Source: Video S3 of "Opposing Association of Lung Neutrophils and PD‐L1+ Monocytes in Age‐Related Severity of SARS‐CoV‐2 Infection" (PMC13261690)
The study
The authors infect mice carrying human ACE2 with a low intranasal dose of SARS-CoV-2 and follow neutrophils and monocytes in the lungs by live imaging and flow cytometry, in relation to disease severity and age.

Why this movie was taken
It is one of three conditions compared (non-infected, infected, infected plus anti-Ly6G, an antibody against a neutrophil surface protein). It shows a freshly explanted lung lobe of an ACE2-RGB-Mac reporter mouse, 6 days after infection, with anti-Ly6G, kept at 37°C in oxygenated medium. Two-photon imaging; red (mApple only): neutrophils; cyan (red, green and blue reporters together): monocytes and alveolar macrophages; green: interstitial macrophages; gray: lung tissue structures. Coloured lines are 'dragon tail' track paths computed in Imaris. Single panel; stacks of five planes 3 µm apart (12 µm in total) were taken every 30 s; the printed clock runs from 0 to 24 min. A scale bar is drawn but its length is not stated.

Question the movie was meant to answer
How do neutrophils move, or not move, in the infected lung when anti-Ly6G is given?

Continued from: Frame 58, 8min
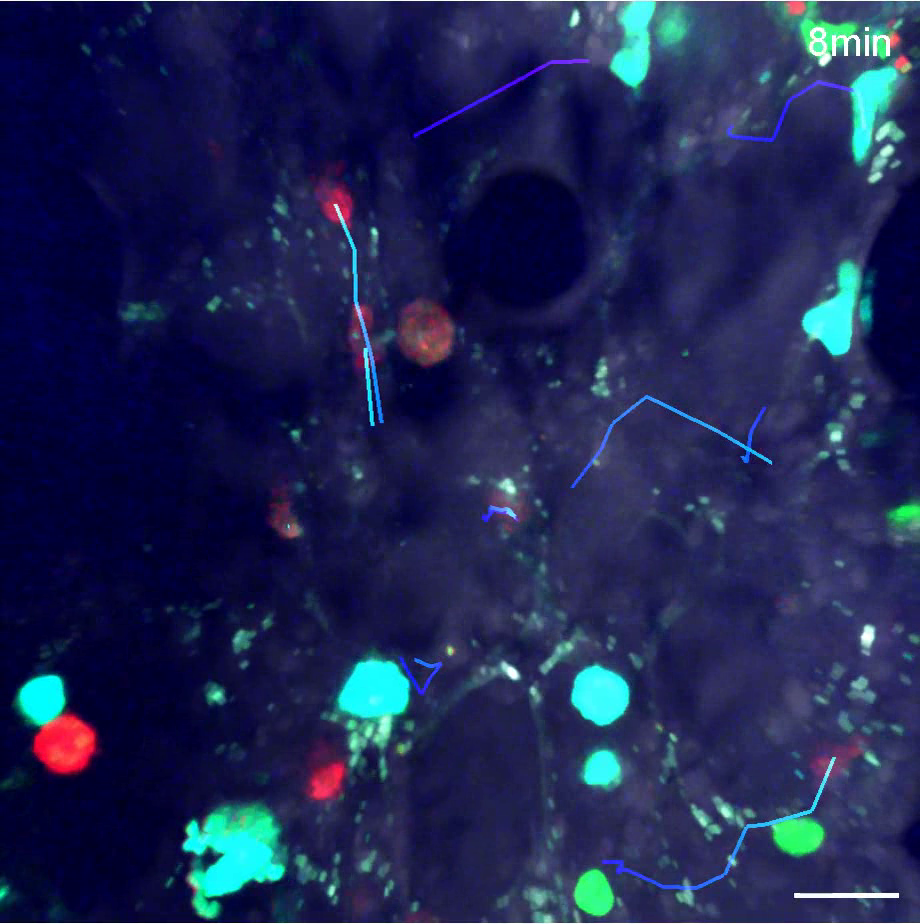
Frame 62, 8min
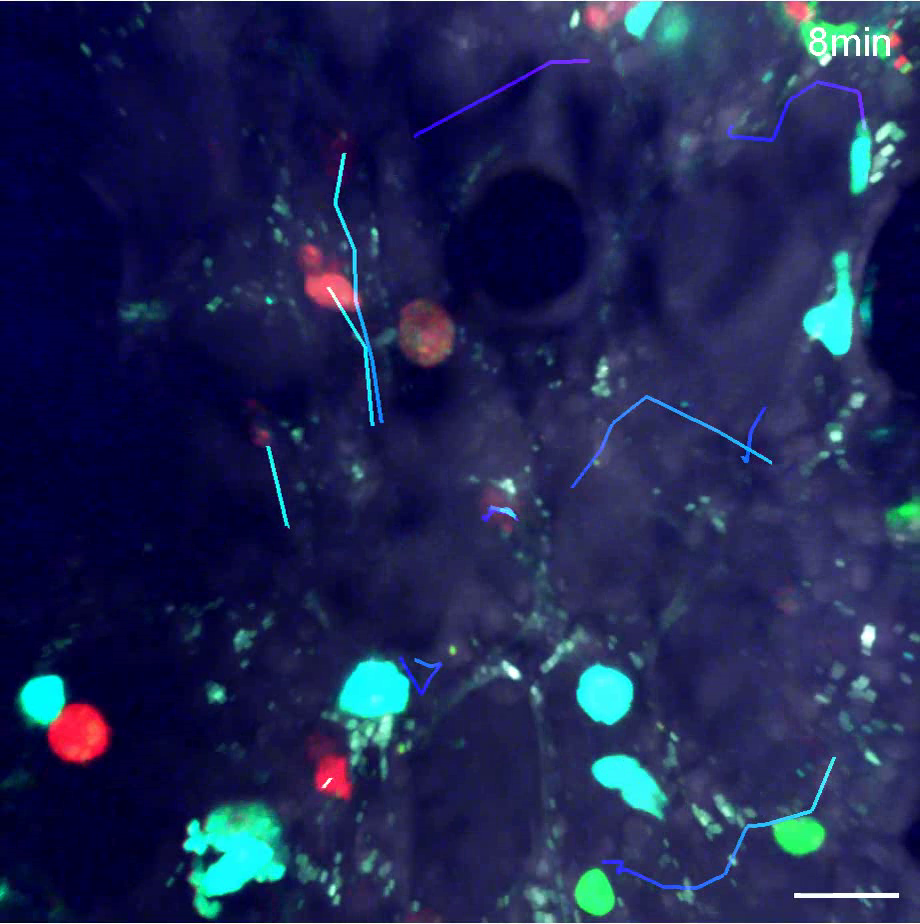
Neutrophil migration under anti-Ly6G stays fast, but the shared route now divides. The following neutrophil veered off the leader's path, away from the airspaces, and thickened into a bright body with a small lobe ahead. It probably turned into a side branch of a capillary or gap, so my "almost the same path" holds only for the first stretch. The leader continued straight and faded out. Farther left, a dim neutrophil moved roughly parallel to them by about 1.4 neutrophil widths in one step. That would be near 28 µm/min at 10 µm per width, so residual vessel pressure or a linkage error may contribute.

Monocyte-lineage cells also moved: the upper-right one pulled in its broad rear and slid downward as a slim rod, while the small cell below the round macrophage lengthened into a tapered body, polarising or rising into the stack. The neutrophil past the second interstitial macrophage disappeared. The rounded neutrophil shifted a quarter-width around its nearly fixed partner, still attached and unpolarised.

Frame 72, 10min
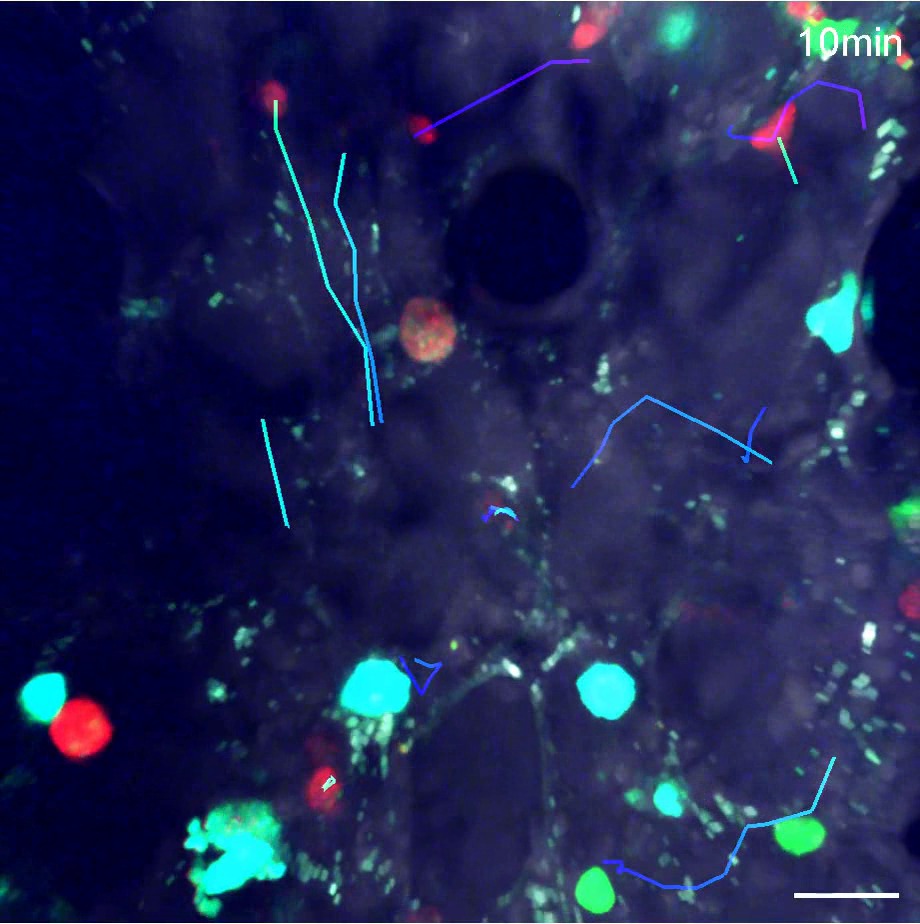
Neutrophils under anti-Ly6G keep crawling in bursts, now with a clear fast and slow phase. The following neutrophil, its small lobe leading, advanced a little over three neutrophil widths in about 1.5 minutes, elongated, then slowed and became a small round spot, perhaps partly leaving the volume. Its path runs roughly parallel to the leader's after the split, so neighbouring channels fit better than a sharply diverging side branch.

In the upper right, a neutrophil rose from a faint patch into a bright wedge, lying on the route an earlier neutrophil took away from the interstitial macrophages. Another surfaced at the end of the doubtful track leap; it makes that site a plausible passage but does not validate the link.

The small triple-reporter cell below the round macrophage is genuinely migratory: it stretched into two lobes, moved its bulk forward and thinned its rear into a tail, which favours a monocyte. It then shrank to a small round body where its front had been, by compacting or by partly leaving the volume. The slim upper-right one vanished. The rounded neutrophil remains paired, and the one beside the other large macrophage rounded up with little displacement.

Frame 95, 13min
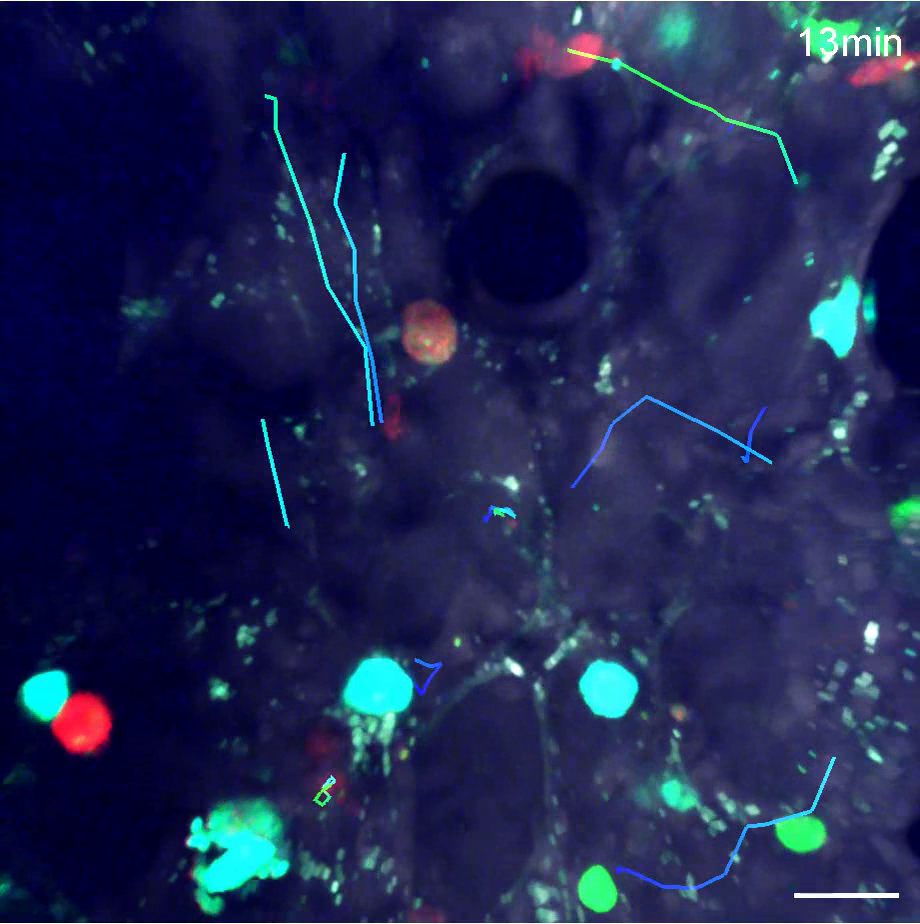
Neutrophils under anti-Ly6G still migrate by a stretch, pause and advance cycle. The upper-right one first stretched into a bent two-lobed body, probably its front pulling through a constriction before its rear. It then gathered into a compact lobed shape and advanced slowly for about a minute, then quickly to the upper edge, roughly three and a half neutrophil widths in all. A second neutrophil was already there, so the fast last step could partly reflect a track swap.

A faint elongated neutrophil now lies at the start of the earlier shared route, perhaps a third user of that passage. The follower and the neutrophil beside the ragged macrophage faded, the latter after only short back-and-forth movement.

The triple-reporter cell that had migrated below the round macrophage stayed at its new site: it expanded again, rounded, branched, stretched and compacted with little net displacement, so a migratory phase gave way to local probing. A weak mixed-signal cell surfaced between it and the round macrophage and faded within about two minutes. Another triple-reporter cell, probably a monocyte, passed through the upper right in about two minutes. The rounded neutrophil remains paired and unpolarised.

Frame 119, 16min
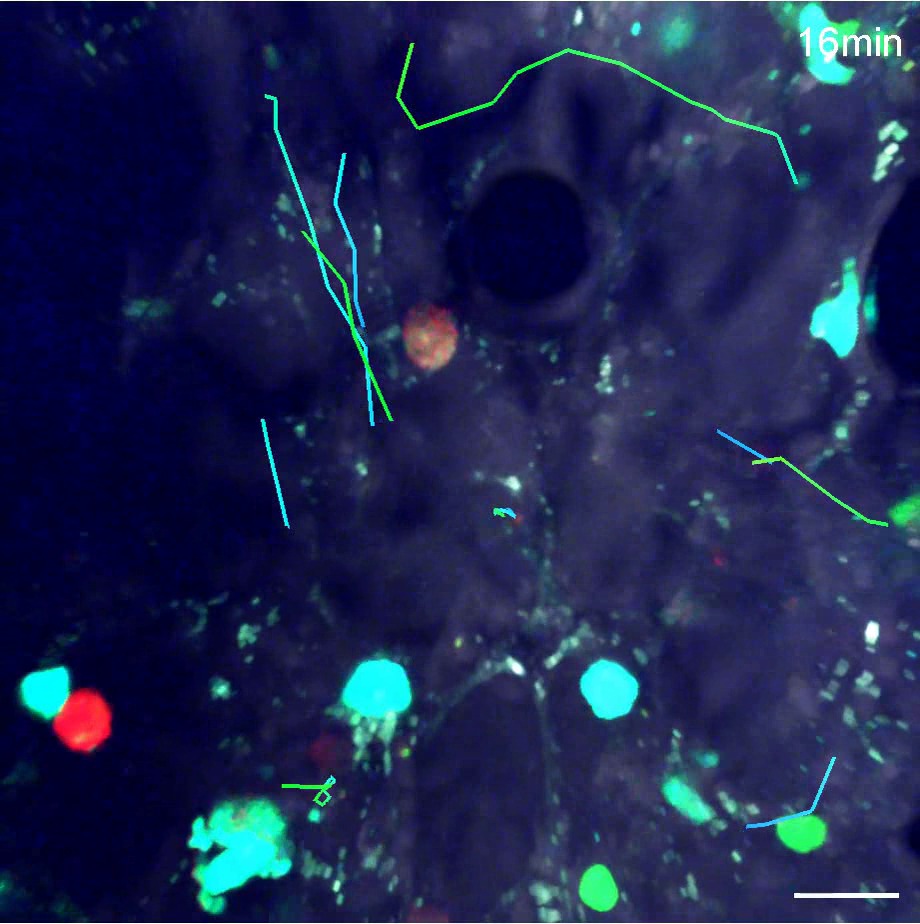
Neutrophils under anti-Ly6G reuse established passages, and the faint elongated cell proves to be a third user of the left-hand one. It advanced about three and a half neutrophil widths in roughly two minutes along the earlier pair's path, then faded out. This strengthens the case for a capillary or gap guiding them, though a shared cue remains possible.

Another neutrophil surfaced against the right-hand interstitial macrophage, stretched into a bright elongated body and left within about a minute, so contact was probably brief. Its dim continuation reached the end of an older track from the opposite side.

The upper-edge neutrophil's track curves above the large round airspace, then turns sharply away. This could be steering around the alveolar wall, but the turn lies where a separate faint neutrophil sat from about 9.5 to 12 min, and the steps around it show little or no body. The track may have passed from one cell to the other.

A triple-reporter cell, probably a monocyte, entered at the upper right, bent, then lay beside an interstitial macrophage. The lower triple-reporter cell elongated nearly in place. The rounded neutrophil stays paired and unpolarised.

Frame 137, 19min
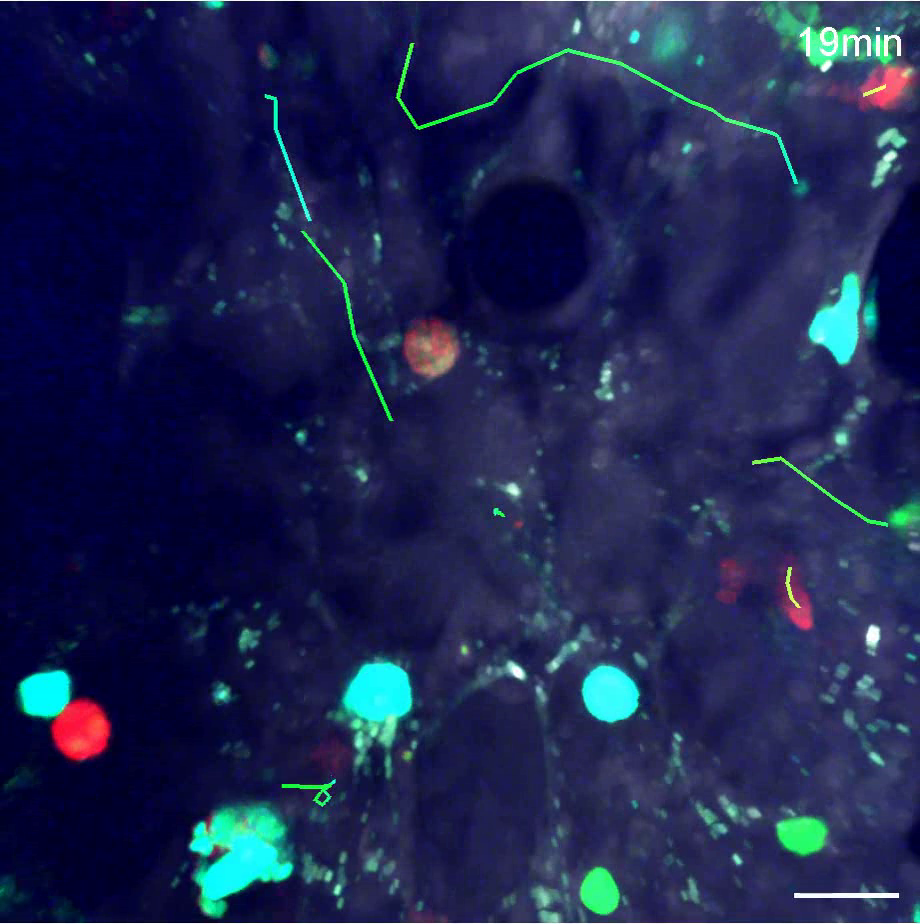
Neutrophils under anti-Ly6G still differ in how they move, now within the same small patch of tissue right of centre. One rose dimly into the stack, curved into a crescent and drew back into a lobed body, shifting only about half a neutrophil width in some two minutes, which looks like local probing. Beside it, a second surfaced as a faint spot and within about a minute became an elongated cell with a bright front. It moved steadily, probably crawling along a narrow space.

Another neutrophil stretched in from the upper edge above the large airspace and vanished. A fourth reached the upper-right interstitial macrophage, where the probable monocyte is no longer visible; contact is uncertain.

The lower triple-reporter cell advanced about one neutrophil width and faded, so its earlier elongation probably preceded migration out of the volume. No neutrophil visibly used the left-hand passage, so traffic there is intermittent. The rounded neutrophil moved only with tissue drift, still paired and unpolarised.

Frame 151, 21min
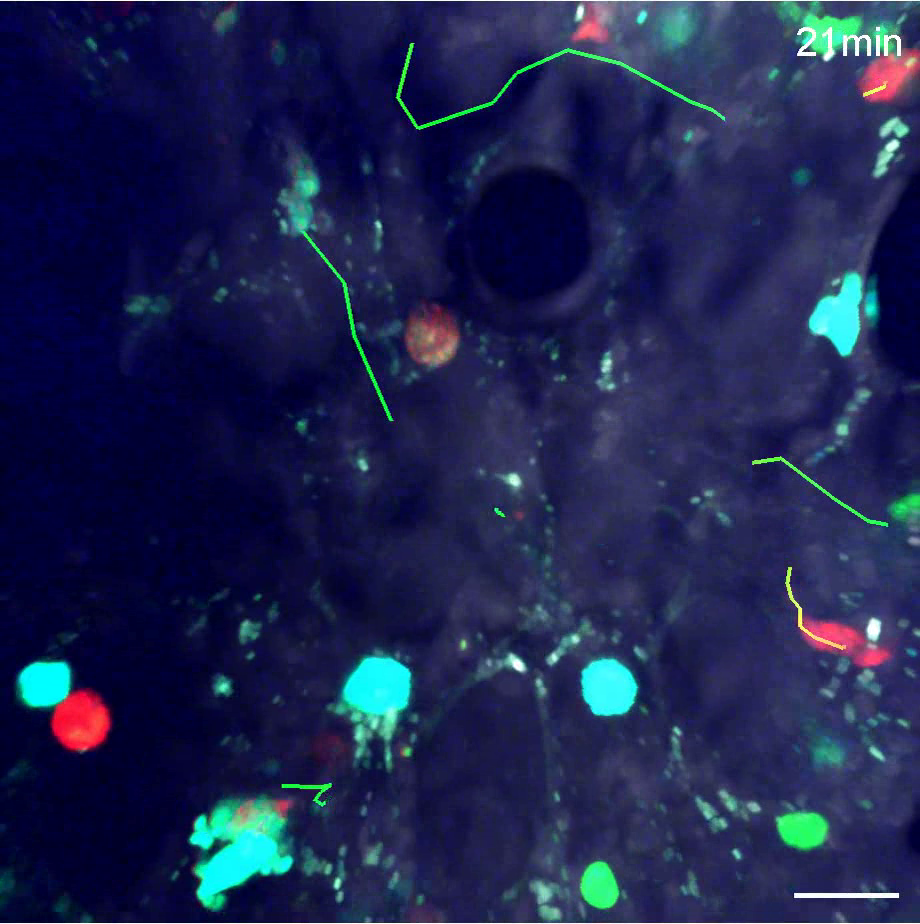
Neutrophils under anti-Ly6G can still complete a full crawling cycle, shown most clearly by the steady mover right of centre. Its bright front pushed ahead first, drawing the body into a bent strand about two neutrophil widths long while the rear stayed near its old place. The rear then came forward, leaving a shorter, two-lobed body that had turned and advanced about one neutrophil width. This order fits actin protrusion followed by myosin-driven rear contraction, and the narrow middle suggests a tight curved passage.

Its neighbour compacted and disappeared, so the half-width shift I called probing may have been part of a move out of the volume. Neutrophil signal emerged along the ragged macrophage's upper side; overlap in depth is as plausible as contact. A dim, lobed mixed-signal cell, perhaps a monocyte, surfaced on the left-hand passage, hinting that the passage is not used by neutrophils alone. The neutrophil beside the upper-right interstitial macrophage reshaped nearly in place, and the paired one stays unpolarised.

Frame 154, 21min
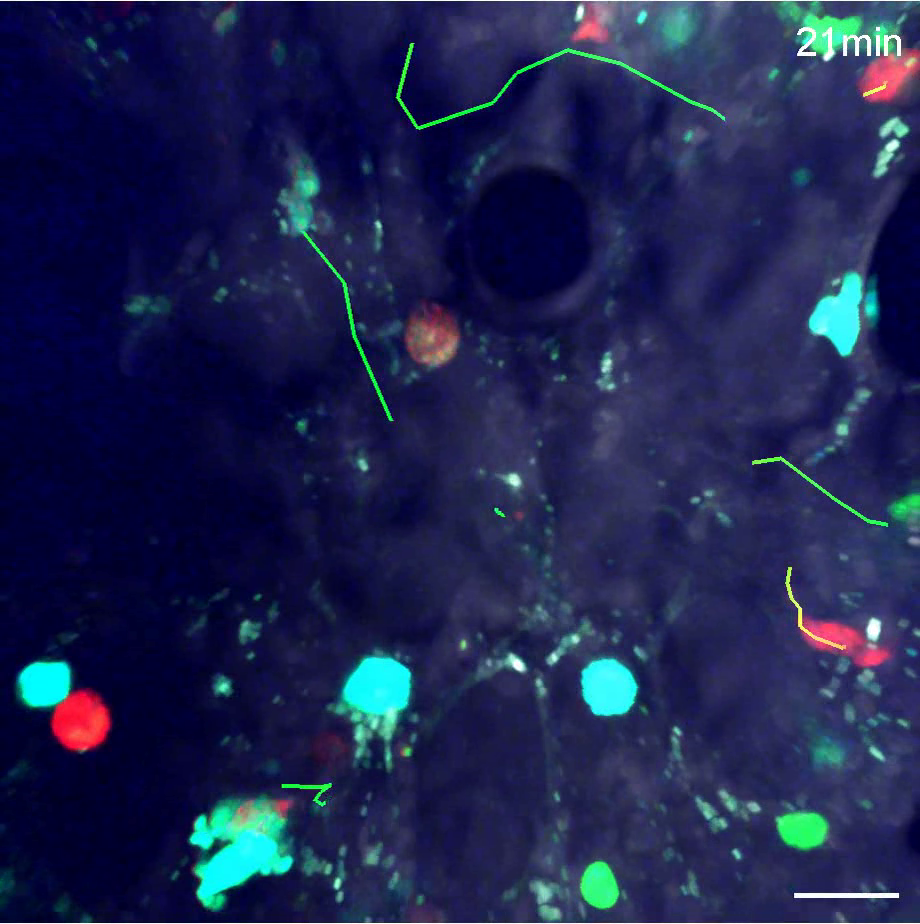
The system has not visibly changed. The two-lobed neutrophil right of centre, the one beside the upper-right interstitial macrophage and the dim mixed-signal cell on the left-hand passage all keep their outlines, and no track has lengthened. The clock still reads 21 min, and even the fastest crawlers and the fixed tissue are identical, so this is almost certainly the same 30 s stack still on display. It is therefore not a pause in migration, nor a delayed arrest under anti-Ly6G, and it should not count toward neutrophil speed or resting time.

The held view does show that the round mixed-signal cell beside the large central airspace has mottled signal throughout its body. That fits one cell containing autofluorescent or ingested material, or a second reporter, at least as well as a neutrophil overlapping something else, so I would still leave it out of the neutrophil answer.

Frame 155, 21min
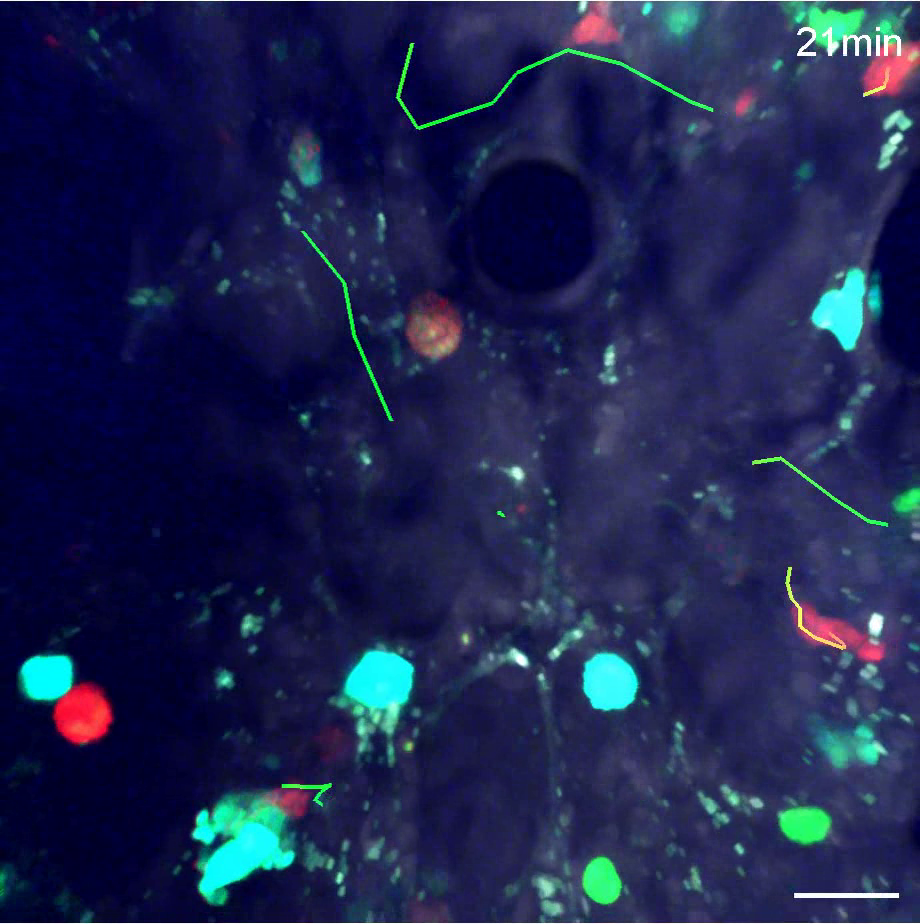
Neutrophils are moving again after the held frame, but the clearest mover has stopped making progress. The two-lobed neutrophil right of centre has stretched back along its own path while its small far lobe stays nearly in place, and its track folds back by about a third of a neutrophil width. It probably protruded again from its former rear, perhaps because the way ahead is tight. Last interval's full crawling cycle therefore need not mean sustained forward migration.

The neutrophil signal over the ragged macrophage has gathered into a small body at its edge, which favours overlap or brief contact over engulfment. A small neutrophil has surfaced near the start of the curved route above the airspace, possibly a second user, and the one at the upper edge shows more of its body. The mixed-signal cell on the left-hand passage compacted and advanced about half a neutrophil width, so it is motile, though its identity is still open. The rounded neutrophil shifted only with tissue drift, still paired and unpolarised.

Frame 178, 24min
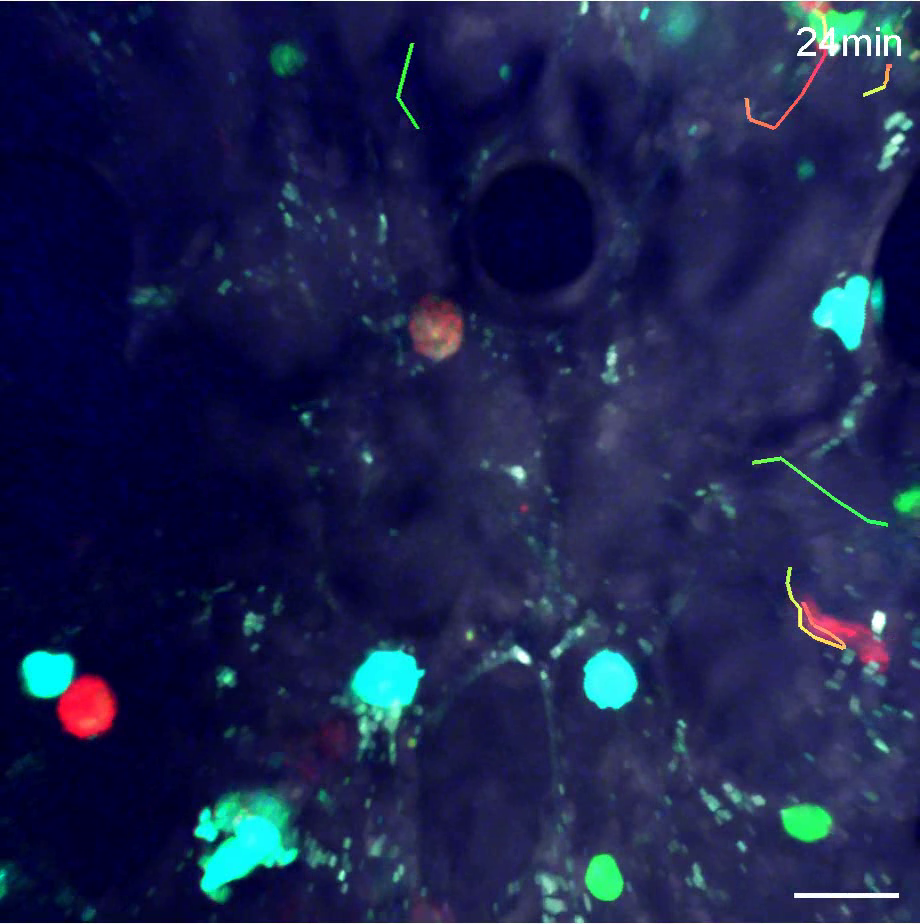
Neutrophils under anti-Ly6G end the recording as they began it, some migrating and others working in place. The two-lobed one right of centre drew in its far lobe, swung its bulk back along its path, then sent a lobe out toward the old site again, with little net displacement. This strengthens local probing over blocked onward migration, though a tight passage could still be the cause.

The small neutrophil above the airspace grew into a hook, stretched and travelled nearly three neutrophil widths in some 2.5 minutes, until it overlapped the upper-right interstitial macrophage. It did not follow the curved route onward. Instead it retraced, in the opposite direction and to within about a fifth of a neutrophil width, the path by which the first crawling neutrophil left those macrophages at 0 to 3 min. Two-way use fits a fixed gap or capillary better than flow or a lasting one-way gradient.

A triple-reporter cell, probably a monocyte, compacted and moved roughly two neutrophil widths past the probing neutrophil before vanishing. The mixed-signal cell on the left-hand passage also left, as did the neutrophil signal by the ragged macrophage. The rounded neutrophil stays paired and unpolarised. Remaining neutrophils are therefore not uniformly immobilised, but whether anti-Ly6G changes their speed or number needs the other two conditions.

